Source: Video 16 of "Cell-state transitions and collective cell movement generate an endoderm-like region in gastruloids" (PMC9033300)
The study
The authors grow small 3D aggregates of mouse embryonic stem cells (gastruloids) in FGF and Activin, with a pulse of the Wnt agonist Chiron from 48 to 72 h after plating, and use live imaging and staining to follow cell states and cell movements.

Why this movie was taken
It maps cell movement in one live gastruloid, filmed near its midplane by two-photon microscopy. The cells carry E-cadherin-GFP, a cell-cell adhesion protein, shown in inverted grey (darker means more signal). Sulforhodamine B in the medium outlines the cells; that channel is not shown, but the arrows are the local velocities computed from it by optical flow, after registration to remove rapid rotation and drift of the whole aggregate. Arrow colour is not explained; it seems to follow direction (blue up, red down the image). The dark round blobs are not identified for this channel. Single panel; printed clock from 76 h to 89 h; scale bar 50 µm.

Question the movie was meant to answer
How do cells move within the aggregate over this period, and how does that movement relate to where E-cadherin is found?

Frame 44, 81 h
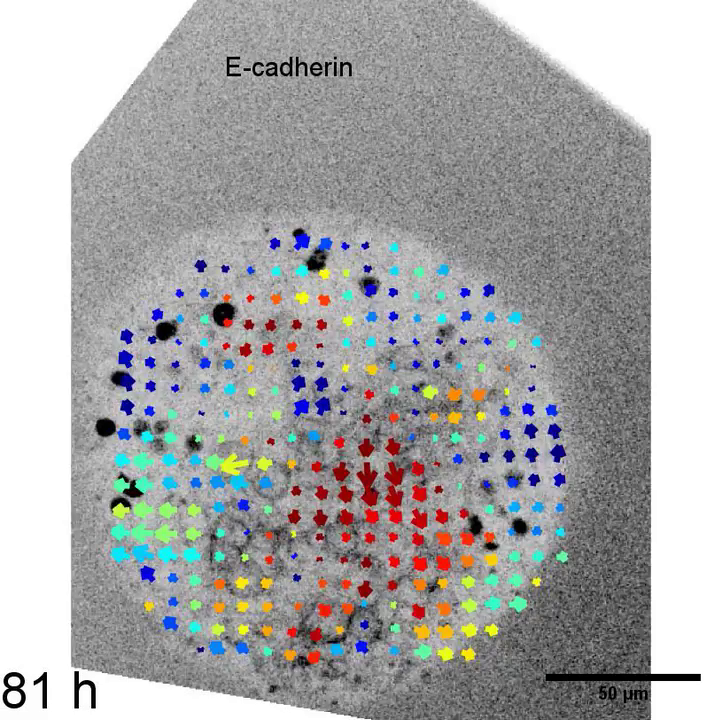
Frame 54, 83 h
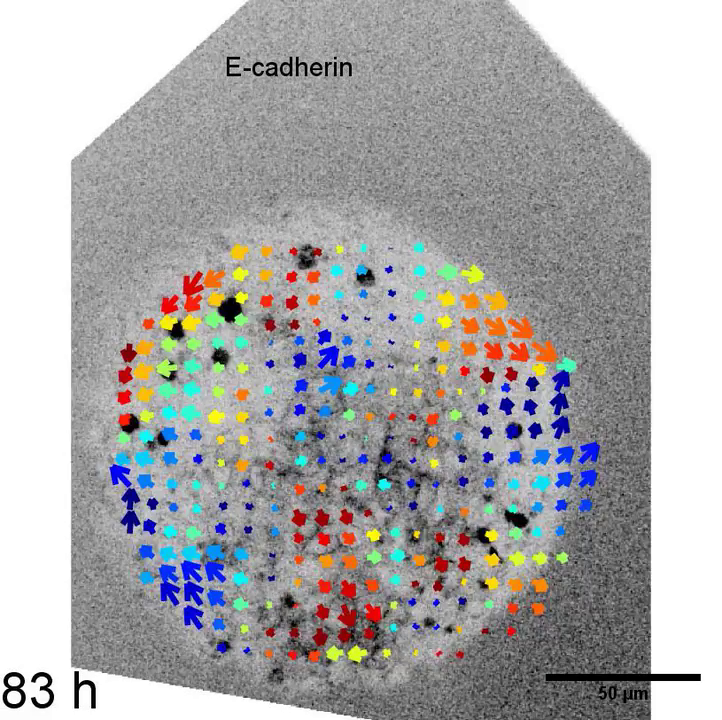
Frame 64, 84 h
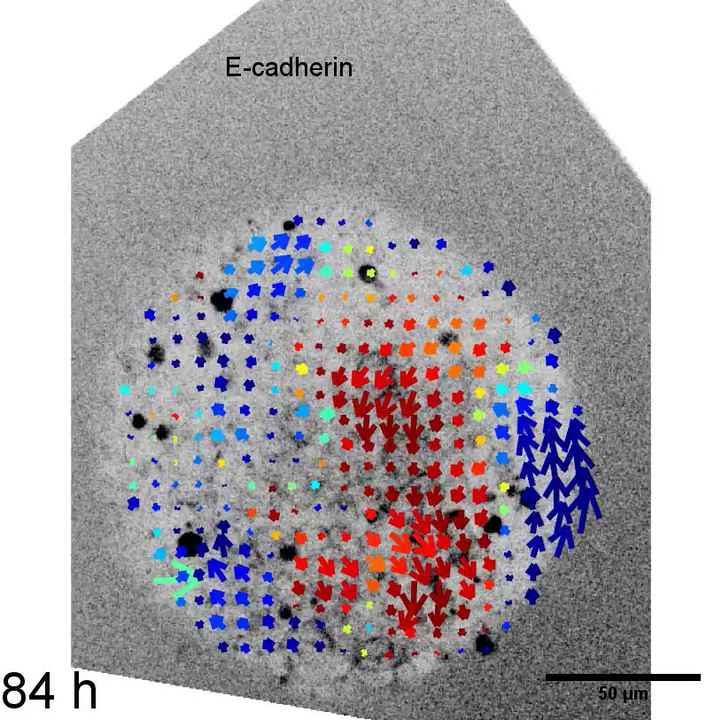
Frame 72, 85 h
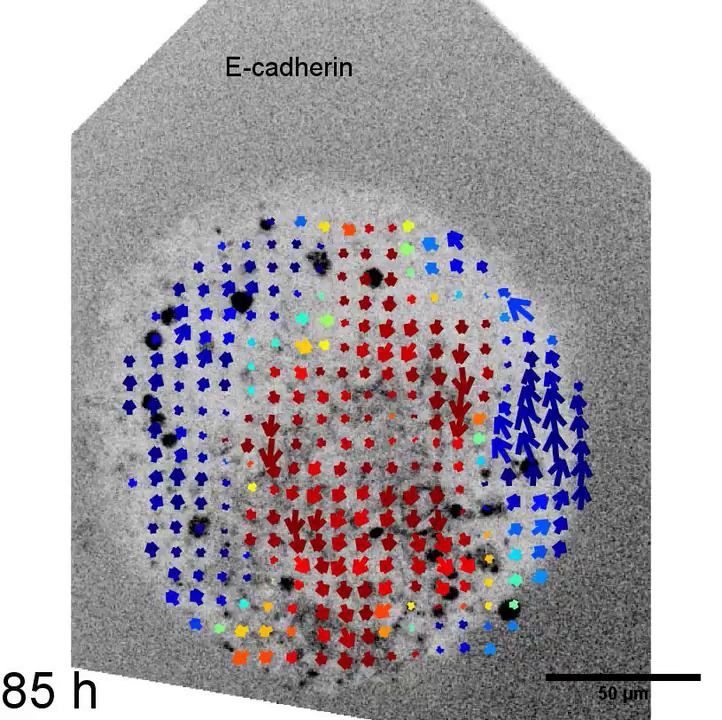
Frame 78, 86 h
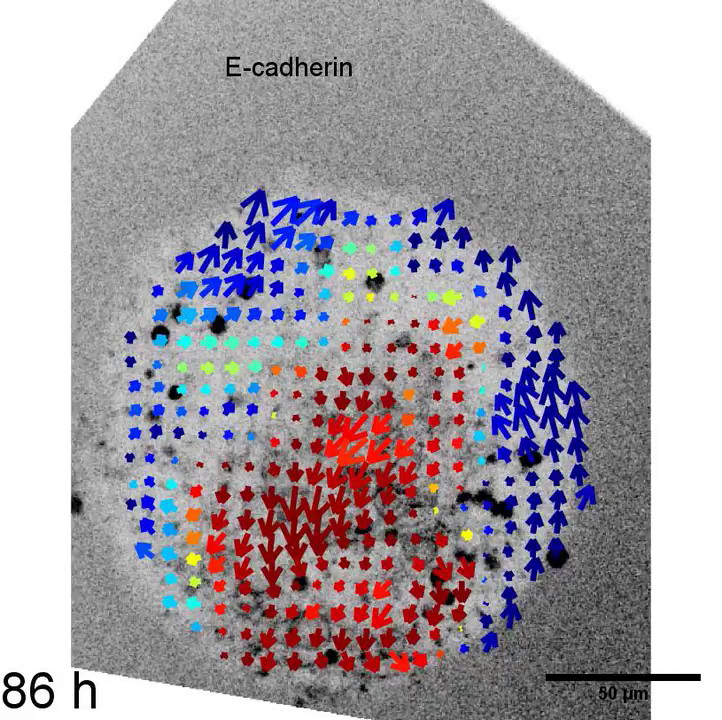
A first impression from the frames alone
A compact dark body stays almost fixed for about 8 h while flow around it repeatedly changes. Seen: what looks like the same dark round body stays in nearly the same upper-left place from about 81 h to the end. It drifts only about 10-15 µm overall, first slightly up and rightward, then slightly down. Over the same period the arrows around it reverse, burst upward (about 85-86 h) and turn inward. Inference: it may sit near the eye of the left-hand swirl, or be trapped in slow tissue, so bursts there would be brief with little net transport. So small a net displacement far from the centre also argues against large accumulated residual rotation of the whole aggregate, an alternative left open in the notes. Caveats: identity is inferred from similar size and position in sampled frames, and registration may itself have locked onto such dark bodies.

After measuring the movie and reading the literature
A dead cell lingers in slow tissue
One apparently dead cell stays near the same spot in a stem-cell aggregate for over eight hours, while the tissue around it moves one way and then another with little net travel.

Not tested, first: no marker shows that the body is dead, its motion in depth is unseen, living neighbours were not tracked, unregistered images are unavailable, and there is no no-pulse control. The explanation rests on one body.

Gastruloids at this stage circulate: E-cadherin-rich tissue moves through the middle toward a future tip and other cells return along the outside. The first reader saw one dark body that stayed put.

It is real and a single object. In raw Video 8 it appears in 171 of 171 images from 81 to 89 h, with steps of at most 2.4 µm and no other detected body within 10 µm. It ends 12.6 µm from its start; the arrow movie gives 11.7 µm. With weaker early evidence it lingers for the full 14 h. Relative to the growing aggregate's centroid, however, it moved 16 µm.

Arrows within 22 µm change direction repeatedly, with upward bursts, but rarely point down. I recomputed flow from cell outlines with bright bodies clipped and validated it on known shifts. Over 81-89 h the surrounding flow predicts 10.9 µm of travel, close to that observed. Smoothed velocities agree (0.81, 0.73), best in the body's own sector. Net flow over these eight hours is among the slowest 7%. Against this, unsmoothed agreement is weak, vertical motions oppose at 86-87 h, and over the whole run flow predicts 10.7 µm where the body moved 2.6. Carriage by slow, back-and-forth tissue remains the best reading, at about 0.7.

The body is not clearly at a swirl's eye: vorticity is ordinary and the slowest left-hand point is at least 30 µm away. Full registration locking is unlikely, because other bodies moved 27-50 µm in the same frame and fitted rotation is only -6.7 degrees. Partial locking is not excluded.

Is it special? Among long tracks in this aggregate, 5 of 5 rear bodies end within 15 µm of their start, against 1 of 12 elsewhere (counted), but I chose that split afterwards. In two other aggregates, 18 of 28 and 9 of 15 long tracks moved 15 µm or less (off-aggregate tracks removed); their position and local flow were not compared.

The source reports the circulation and filters dead cells out, without describing their retention in what I read; Figures 1-3 were not opened. The result is sound but modest: a probable passive marker of slow tissue, largely expected from the reported flow.

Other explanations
1. Several bodies in succession. Test: continuous tracking. Rejected for 81-89 h (171 of 171 images); about 0.02 there, higher before 81 h.
2. Registration locked to dark bodies. The decisive test, re-registering unregistered images with bodies masked, cannot be run on published movies. Against full locking: other bodies in the same frame moved 27-50 µm, and bodies-excluded flow gives -6.7 degrees cumulative rotation in 81-90 h, about 5-6 µm at this radius. For partial locking: displacement rises to 20 µm once rigid motion is removed, and the body is still against a centroid that drifts 23 µm; growth may explain this. About 0.15.
3. Eye of the left swirl. Tested, not supported: vorticity is at the 17th, 73rd and 56th percentile in three windows and the slowest left-half point is 30-72 µm away. Bodies leave holes in the map there, so about 0.1.
4. Partly anchored, slipping against the flow. Slopes below 1 do not support it, since flow is smaller than body motion, but the 86-87 h opposition and the whole-run mismatch allow some slip. About 0.15.
5. Mean-velocity subtraction in the published arrows makes the body look fixed. Mean flow sums to only (-0.9, -1.4) µm in 81-89 h; about 0.02.
These overlap, so they need not sum to 1.

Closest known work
PMC9033300 (source; opened, most relevant passages): same aggregate and recirculating flow, dead cells only as signal to filter. Left as new: the track and dwell time of a body and its match to local flow. PMC10866519 (opened, selected passages): traces 14 labelled cells in elongating gastruloids at 91-96 h after correcting rotation and drift; differs in stage and cells, and nothing on retained dead cells in the passages read. PMC11285874 (abstract only): flows in confined adherent aggregates. The Gsell et al. preprint on Marangoni-like tissue flows is cited in PMC10866519 but was not returned by search; untested lead and possibly closer than any of these.

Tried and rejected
A darkness threshold on Video 16 picked up arrows, so tracking moved to raw Video 8. Low-threshold linking fragmented and was replaced. Swirl-eye and full registration-lock readings were tested and not supported. Corrected on review: my Video 9 count of 24 of 35 included 7 tracks outside the aggregate (6 of them 15 µm or less), now 18 of 28 by eye; the arrow radius is 22 µm, not 7. Searches returned mostly off-topic papers, so absence in print is weak evidence.

